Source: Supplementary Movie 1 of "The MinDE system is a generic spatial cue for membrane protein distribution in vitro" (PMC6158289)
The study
The authors put purified bacterial proteins on flat supported lipid bilayers, with no cells present. MinD is an ATPase that binds membrane when it carries ATP; MinE stimulates its ATPase activity and so its detachment. Together with ATP they are known to self-organise on membranes. The authors ask whether this has any effect on other membrane-bound molecules.

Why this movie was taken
It is the simplest test, using a model peripheral membrane protein, mCh-MTS(BsD): mCherry fused to the C-terminal amphipathic helix of Bacillus subtilis MinD, thought unlikely to bind MinDE specifically. Left column: 1 µM mCh-MTS(BsD) alone. Right column: 1 µM mCh-MTS(BsD) with 1 µM MinD (30% EGFP-MinD), 1 µM MinE and ATP. Top row, magenta: mCh-MTS(BsD). Bottom row, green: EGFP-MinD (none added on the left). Drawings above show the components. Confocal microscopy of the membrane, about 4 s between frames, 0 to 295 s by the printed clock. Scale bars 50 µm.

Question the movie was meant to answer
How is mCh-MTS(BsD) distributed on the membrane over time, with and without MinDE, and does its distribution bear any relation to that of MinD?

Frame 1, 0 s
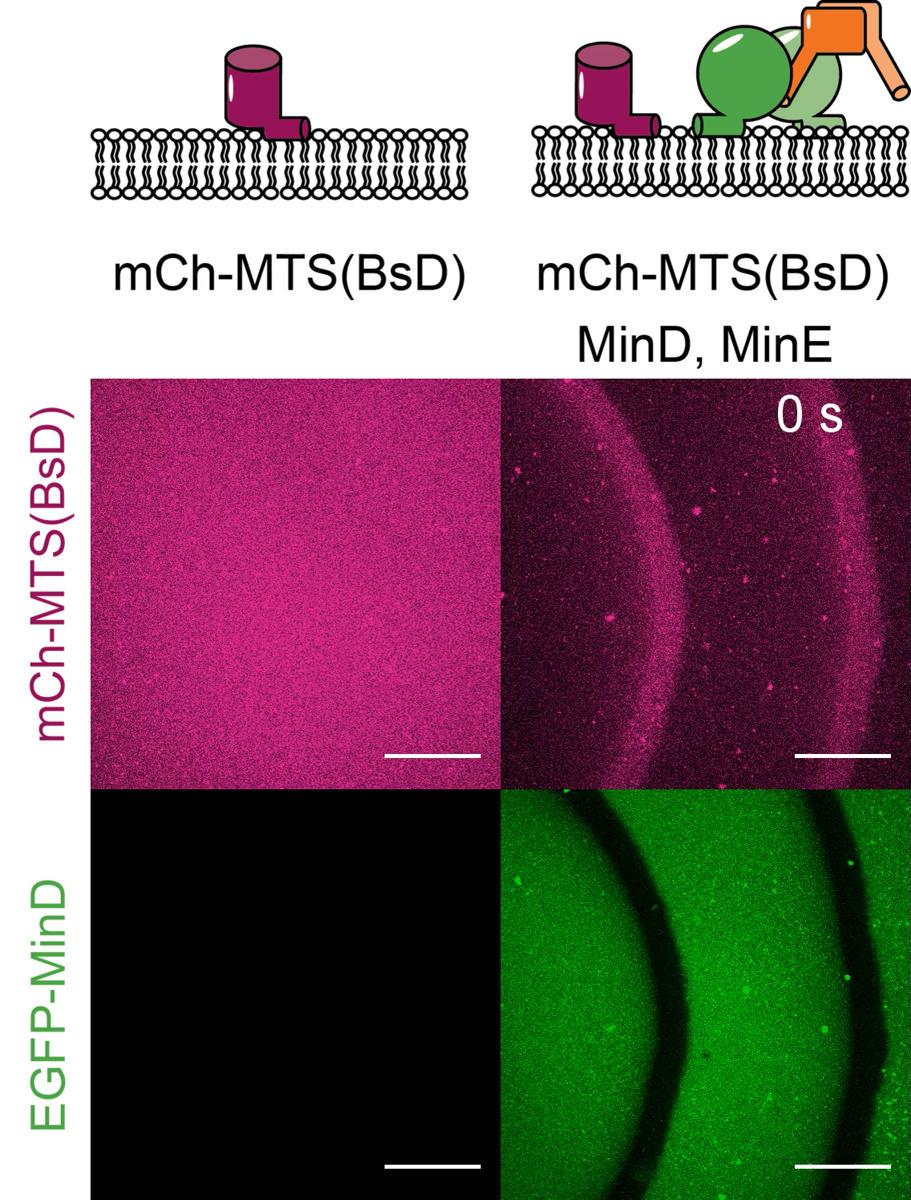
The system is a cell-free membrane carrying two kinds of peripheral protein. MinD with ATP dimerises and inserts its amphipathic helix into the bilayer, recruiting more MinD and then MinE. MinE triggers ATP hydrolysis, MinD detaches, and nucleotide exchange in solution readies it to rebind. In E. coli this cycle drives pole-to-pole oscillation; on flat bilayers it is known to produce travelling waves. mCh-MTS(BsD) has only a helix anchor and no known MinDE partner, so the experiment asks whether the cycle can still position it.

At clock zero, MinDE has already organised: EGFP-MinD covers broad zones separated by curved, MinD-poor bands roughly 20 µm wide. mCh-MTS(BsD) is enriched in those same bands and sparse where MinD is dense, whereas alone it covers the membrane almost evenly, with slight dimming at the corners that is probably uneven illumination. The two proteins are therefore anticorrelated from the start, though one frame cannot separate displacement from blocked binding.

Each MinD-poor band has a sharp outer, convex edge and a more graded inner one. In known MinDE waves MinD builds up gradually at the front and drops abruptly at the rear, so these waves probably travel outward, toward the convex side; motion is still to be shown.

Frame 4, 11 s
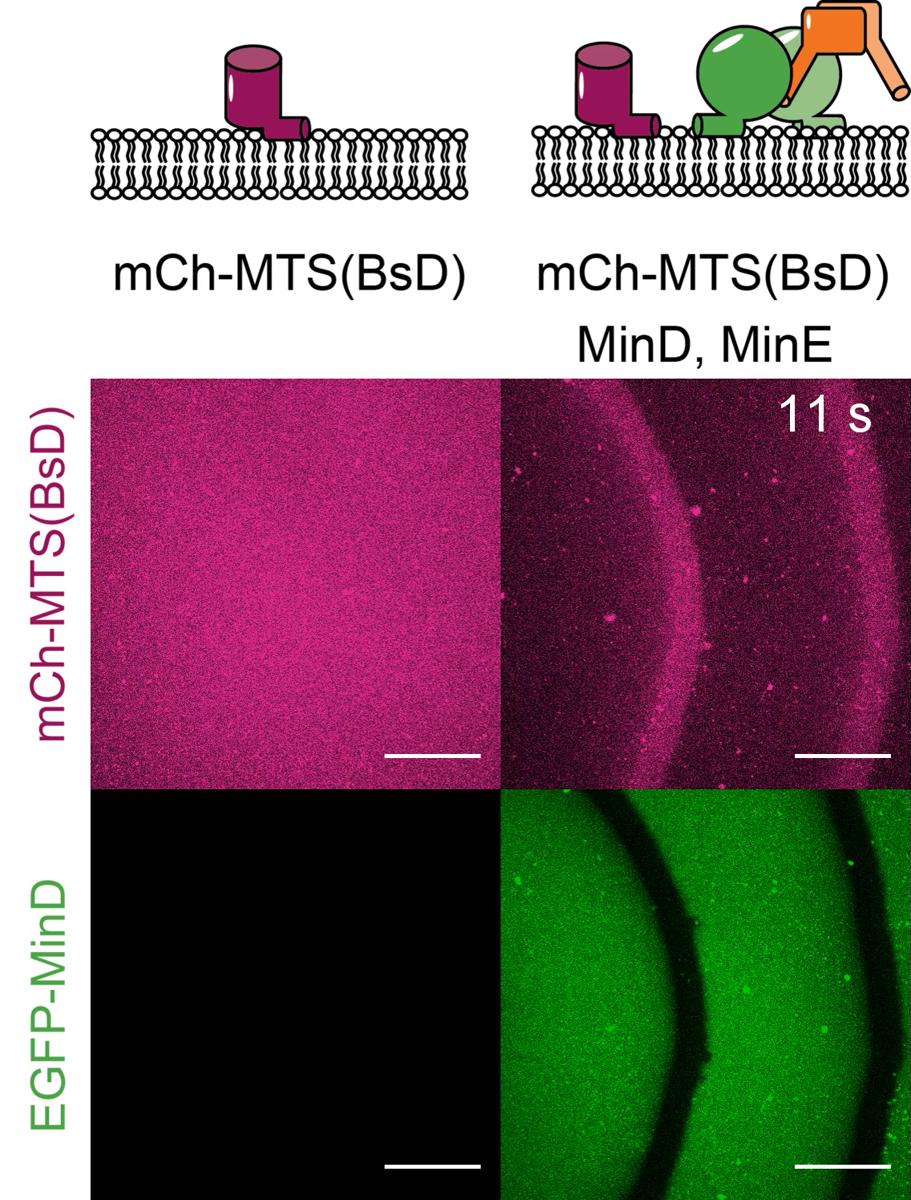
MinD is detaching along the sharp outer edge of each MinD-poor band and rebinding along the graded inner edge, so the waves do travel outward, as the edge shapes suggested. Both bands advance about 10 µm in 11 s, just under 1 µm/s, with little change in width, so detachment and rebinding are balanced. Bright EGFP-MinD spots stay in place, so the membrane is not drifting. MinD molecules are probably not carried along; the wave moves because attachment and MinE-stimulated release occur at successive places.

mCh-MTS(BsD) keeps pace, appearing where MinD has just left and thinning where MinD returns, while its even layer without MinDE is unchanged. It could reach the freed membrane by lateral diffusion or from solution; these frames do not separate the two.

MinD is also lost early at two small sites ahead of the inner band's release edge. One patch is already open at 0 s and widens until the edge meets it at about 11 s; the other opens at about 7 s. Each surrounds a spot that is bright in mCh-MTS(BsD). MinD probably detaches early at such spots, perhaps at membrane defects or protein clusters.

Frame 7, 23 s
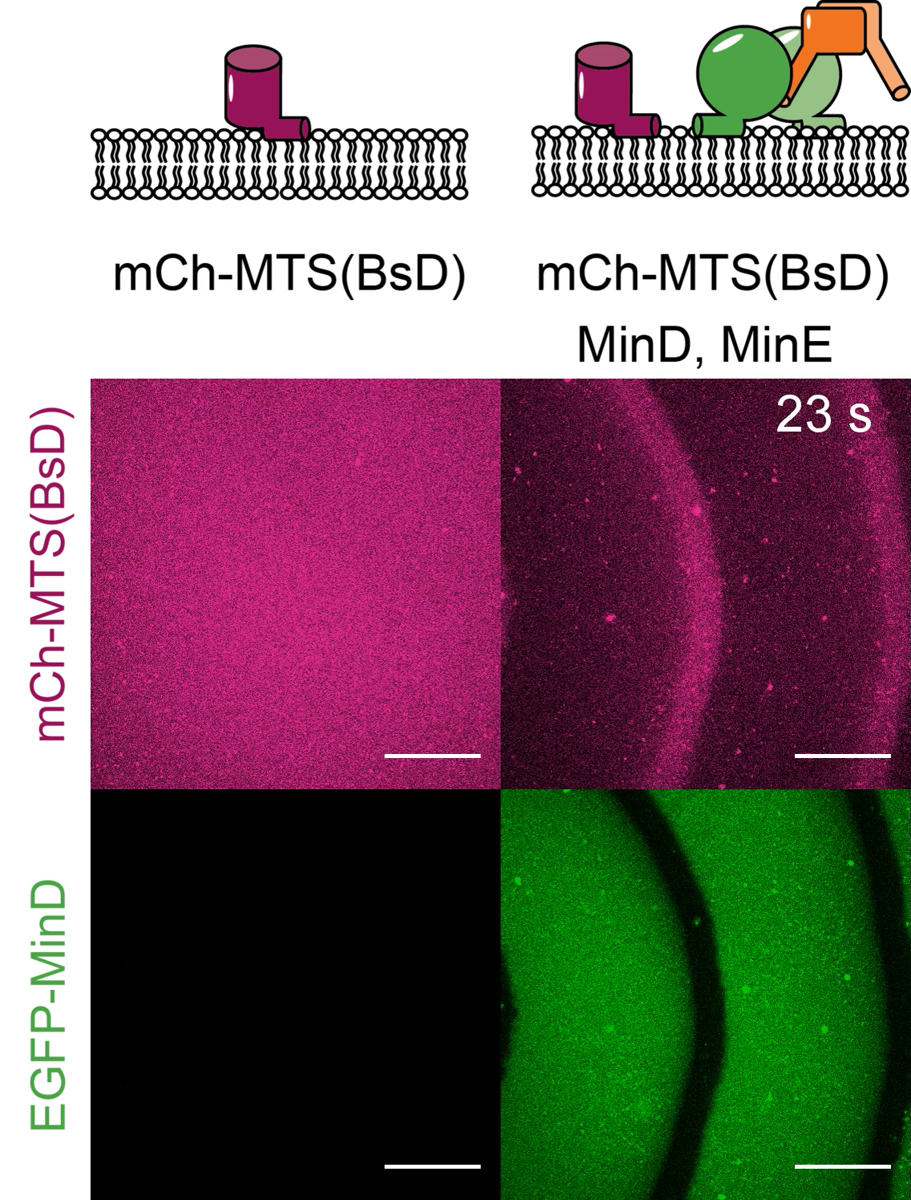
MinD release is starting again behind the existing waves. At 15–19 s a small MinD-poor notch opens at a fixed mCh-MTS(BsD) spot on the concave-side border, and by 23 s it has broadened into a third, still narrow MinD-poor zone some 105–110 µm behind the inner band. The two established bands are about as far apart, so this looks like a repeating wave train, although its origin lies outside the view. The inner band's detachment edge has moved roughly 10 µm in 12 s, still about 0.8 µm/s. If speed and spacing hold, each membrane site should cycle in about 2 min, with MinD largely absent for only about 25 s.

mCh-MTS(BsD) remains confined mainly to that brief window and still tracks the bands, while without MinDE its layer stays even.

The detachment edge has now overtaken both early-release patches. The spot in one retains both EGFP-MinD and mCh-MTS(BsD), whereas the spot in the other keeps mCh-MTS(BsD) but hardly any EGFP-MinD. This favours local protein clusters or membrane irregularities, probably of differing composition, that trigger release around them.

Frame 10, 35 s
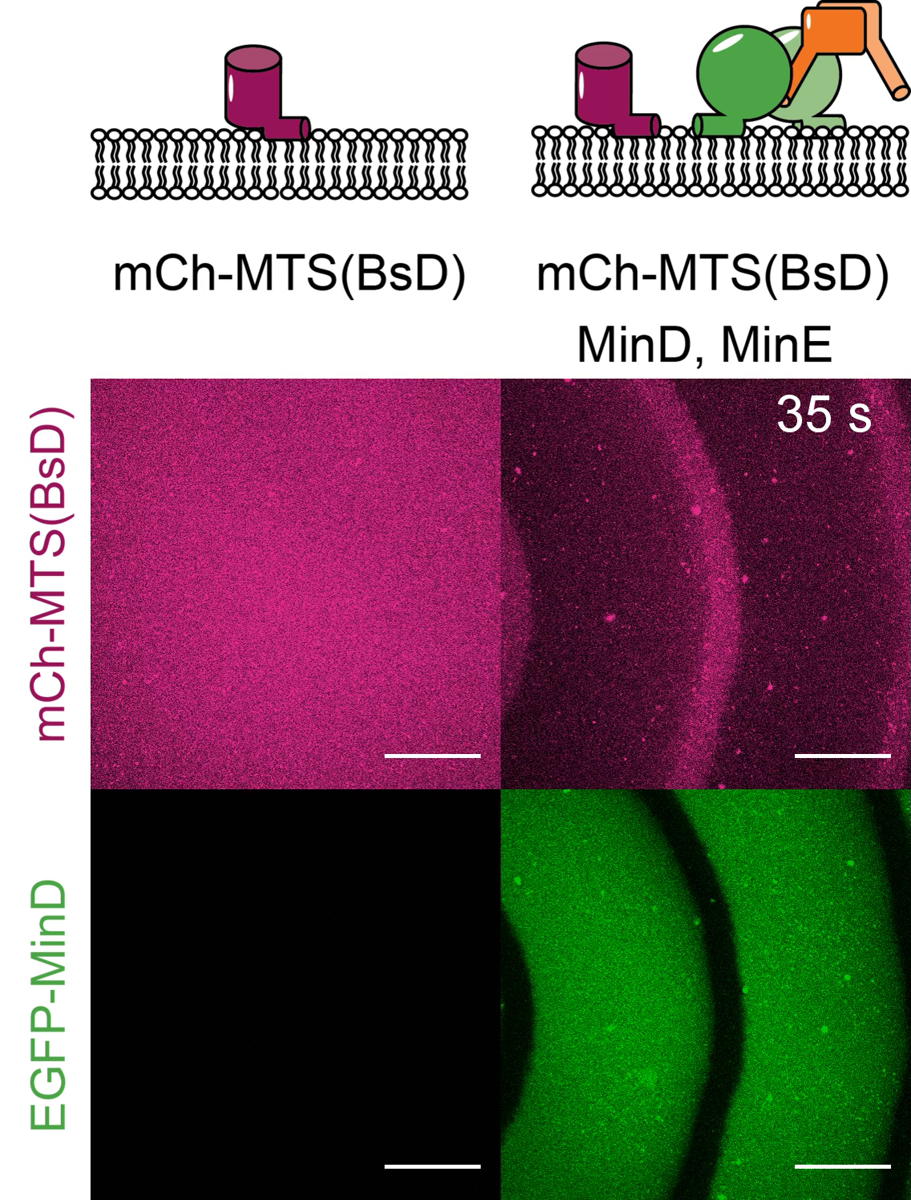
MinD is now being released across a third broad zone, confirming a repeating wave train: the sliver has become a convex MinD-poor area reaching about 17 µm into view. Its detachment edge and that of the inner band each advance roughly 10 µm in 12 s, so their spacing stays near 110 µm. The inner band keeps its width as MinD rebinds along its graded edge, while the outer band is leaving the view. The rebinding edge of the third zone is not yet visible.

mCh-MTS(BsD) populates the third zone as MinD leaves, up to the same boundary, so it occupies newly freed membrane within seconds. It looks dimmer there than in the inner band; filling may lag MinD release, but dimmer illumination at the field edge could contribute. Its layer without MinDE remains steady.

The protein-retaining spot still holds both proteins as MinD rebinds around it, consistent with a fixed cluster. A much larger round EGFP-MinD body comes into focus behind the inner band at about 27–31 s and shifts along the band by 35 s, without an obvious mCh-MTS(BsD) counterpart. Because it moves independently of the wave and the fixed spots, it is probably a loose aggregate.

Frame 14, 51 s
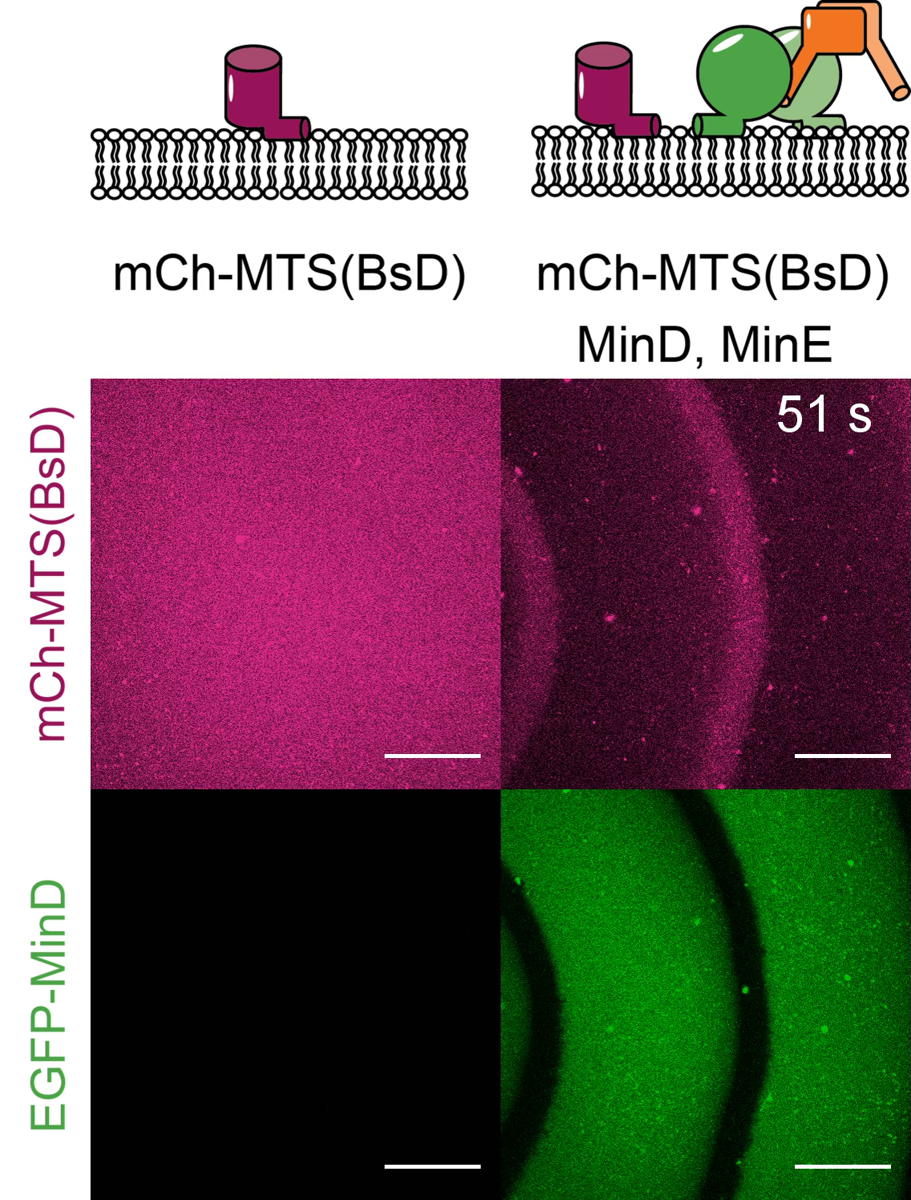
MinD is now rebinding behind the third release edge, which turns that MinD-poor zone into a complete wave band. EGFP-MinD reappears on its concave side around 40 s and widens inward of a gap about 20 µm across, matching the inner band. Fresh membrane thus repeats the same release-and-rebinding sequence, with MinD largely absent for roughly 20 s. Both detachment edges advance about 15 µm in 16 s and stay about 107 µm apart, so the cycle is steady. The delay probably reflects the time needed for MinE to clear and for MinD-ATP to re-establish self-recruitment.

mCh-MTS(BsD) narrows into a matching third band, thinning where MinD returns. It therefore loses ground at rebinding as well as gaining it at release, while its layer without MinDE remains even.

Another fixed spot keeps both proteins inside the inner band. Next to a further spot at the third edge, MinD clears slightly early, supporting locally triggered release at clusters or membrane irregularities.

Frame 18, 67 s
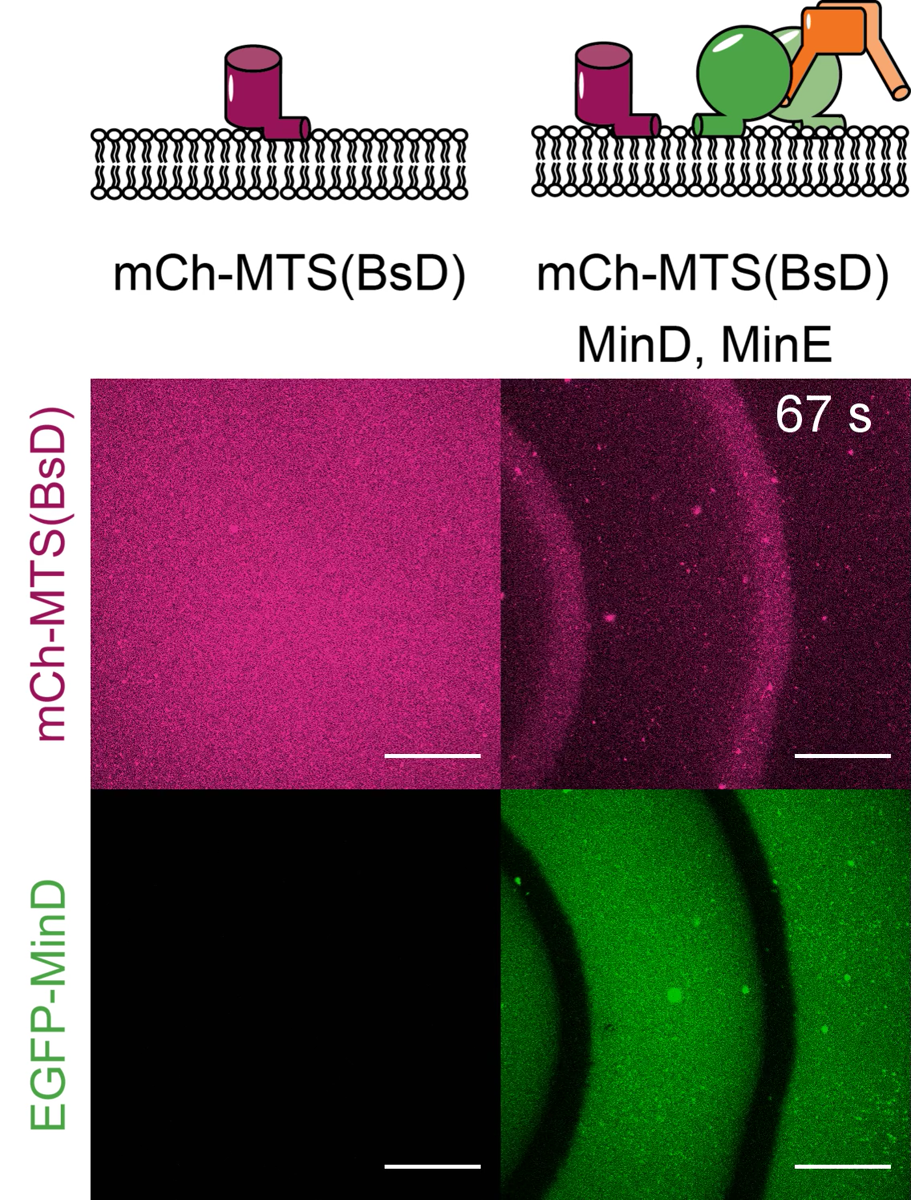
MinDE continues its steady cycle. The two MinD-release edges advance about 13–15 µm in 16 s, roughly 0.9 µm/s, and remain about 107 µm apart, while MinD rebinds behind them fast enough to keep each gap near 20 µm. mCh-MTS(BsD) follows both gaps and stays sparse under dense MinD; its even layer without MinDE does not change. The anticorrelation has thus held as the bands crossed new membrane, which argues against fixed patches of preferred lipid.

By 67 s MinD has also left a small patch about 9 µm ahead of the third release edge, at a fixed spot already bright in mCh-MTS(BsD). This is another sign that clusters or membrane irregularities trigger release early, perhaps because MinD nearing the end of its cycle is easily tipped into detachment.

Between the two bands, a round EGFP-MinD body is at first blurred and then sharpens by 63–67 s, without an obvious mCh-MTS(BsD) counterpart. It is probably the body seen in focus near 31 s, now almost 50 µm farther along the band. Such a body probably moves in and out of focus near the membrane, as an aggregate in the solution just above it would, rather than being part of the wave.

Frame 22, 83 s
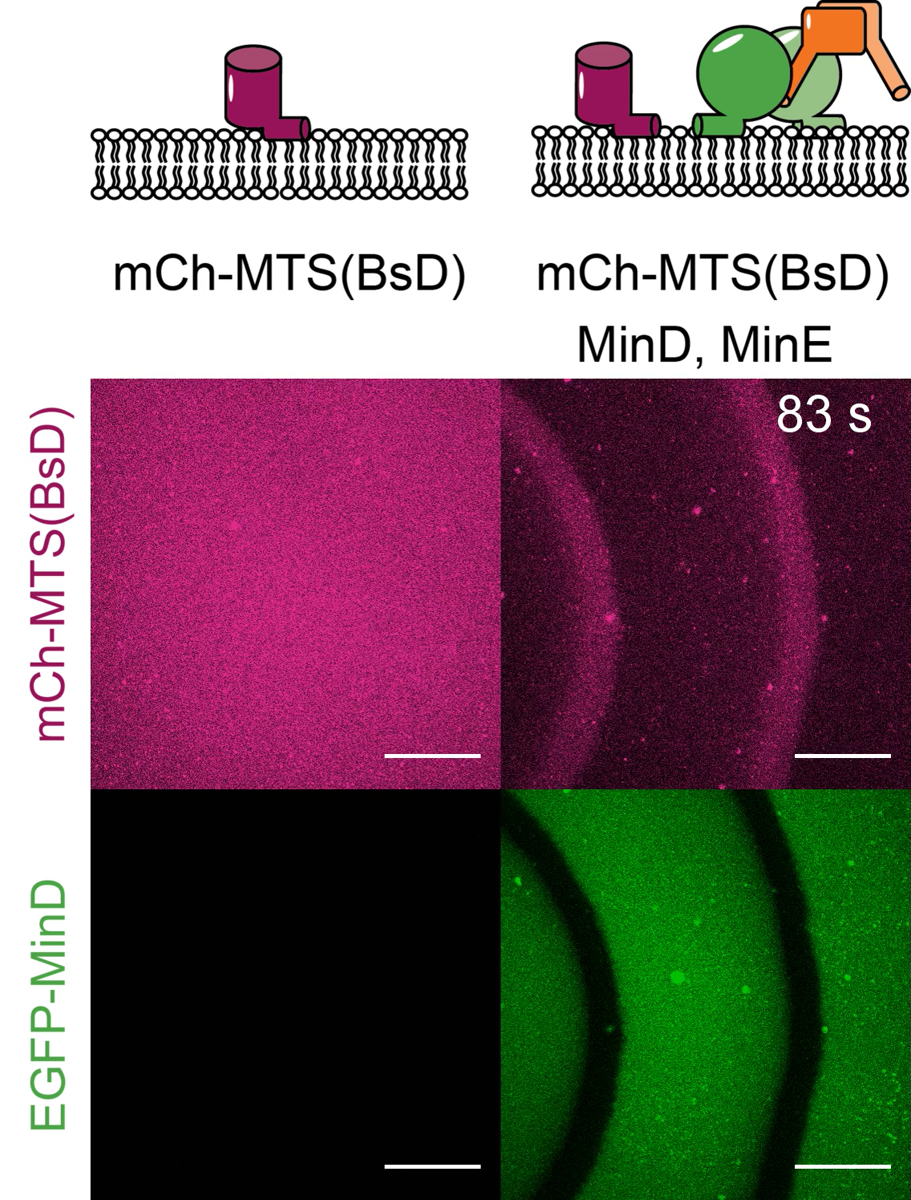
MinDE keeps releasing and rebinding MinD at an unchanged pace. Both release edges advance about 15 µm in 16 s and stay about 105 µm apart, and MinD refills behind them at a matching rate. mCh-MTS(BsD) moves with both gaps, while its layer without MinDE stays even.

Early release ahead of the inner band runs to completion. The small patch grows and meets the advancing edge at about 75 s, and by 83 s the edge has passed it without a lasting distortion. At its centre a fixed spot, already bright in mCh-MTS(BsD), keeps some EGFP-MinD as the surrounding membrane clears. This repeats the earlier patch at a different site, so a local cluster or irregularity probably hastens MinD release nearby but does not set the wave's timing.

The round EGFP-MinD body drifts about 9 µm, roughly along the band rather than with the wave, while neighbouring spots stay put. It is therefore not firmly anchored, which fits an aggregate resting loosely on, or just above, the membrane.

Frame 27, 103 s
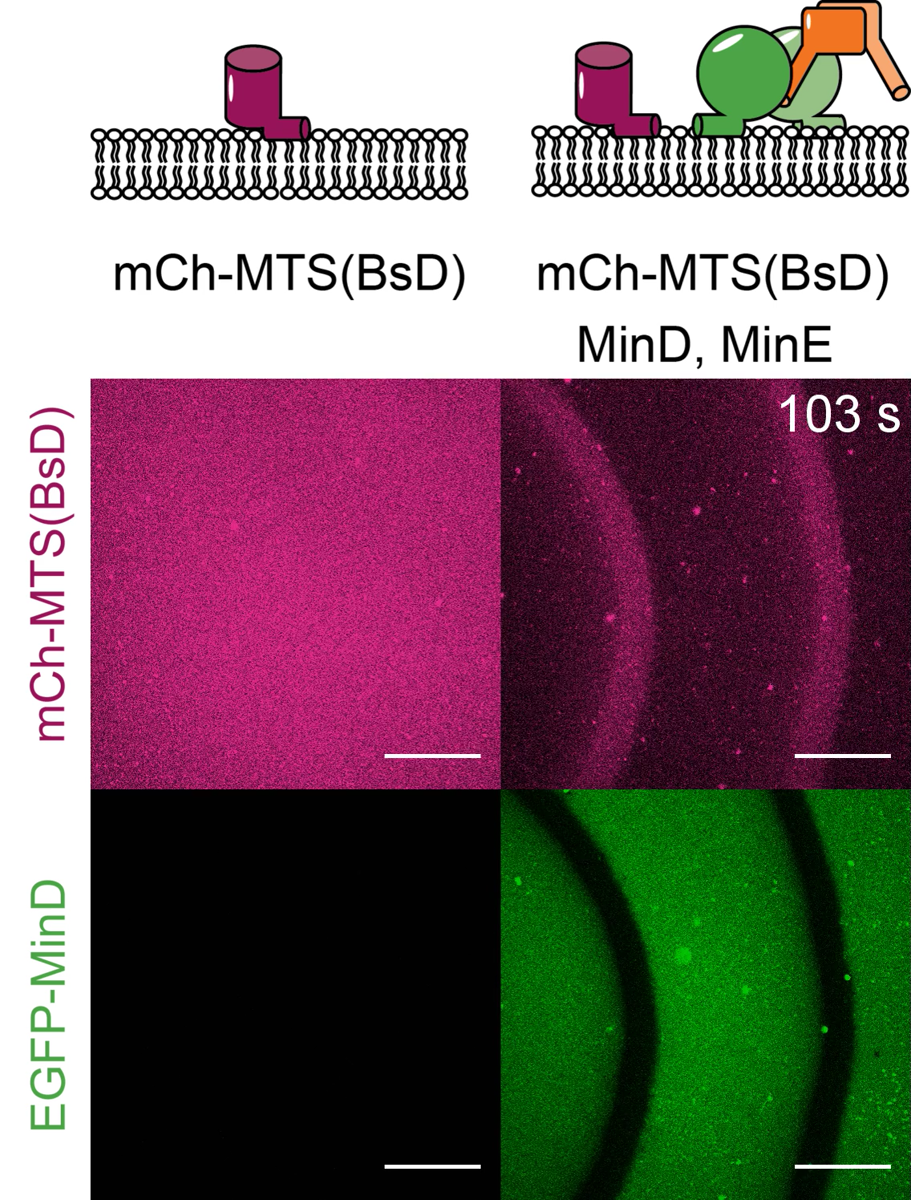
MinDE completes a release-and-rebinding sequence at one traceable membrane site. At 83 s, MinD has just left the area around the fixed spot in the inner band; between about 95 and 103 s EGFP-MinD returns around it while the mCh-MTS(BsD) layer thins. The site has thus been MinD-poor for roughly 20–25 s, matching the estimate from band width and speed. The spot itself keeps both proteins throughout, as a stable cluster would.

Both release edges move outward 17–19 µm in 20 s. Their spacing is now about 102–104 µm, possibly a little shorter than before but close to measurement error. The outer edge has now cleared MinD around another spot, which remains bright in EGFP-MinD. mCh-MTS(BsD) still tracks both gaps, and its layer without MinDE stays even.

The round EGFP-MinD body drifts another 11 µm or so, still mainly along the band, and broadens, perhaps spreading or shifting in focus. It is still ahead of the inner release edge, so the wave has not yet tested whether it can release that MinD.

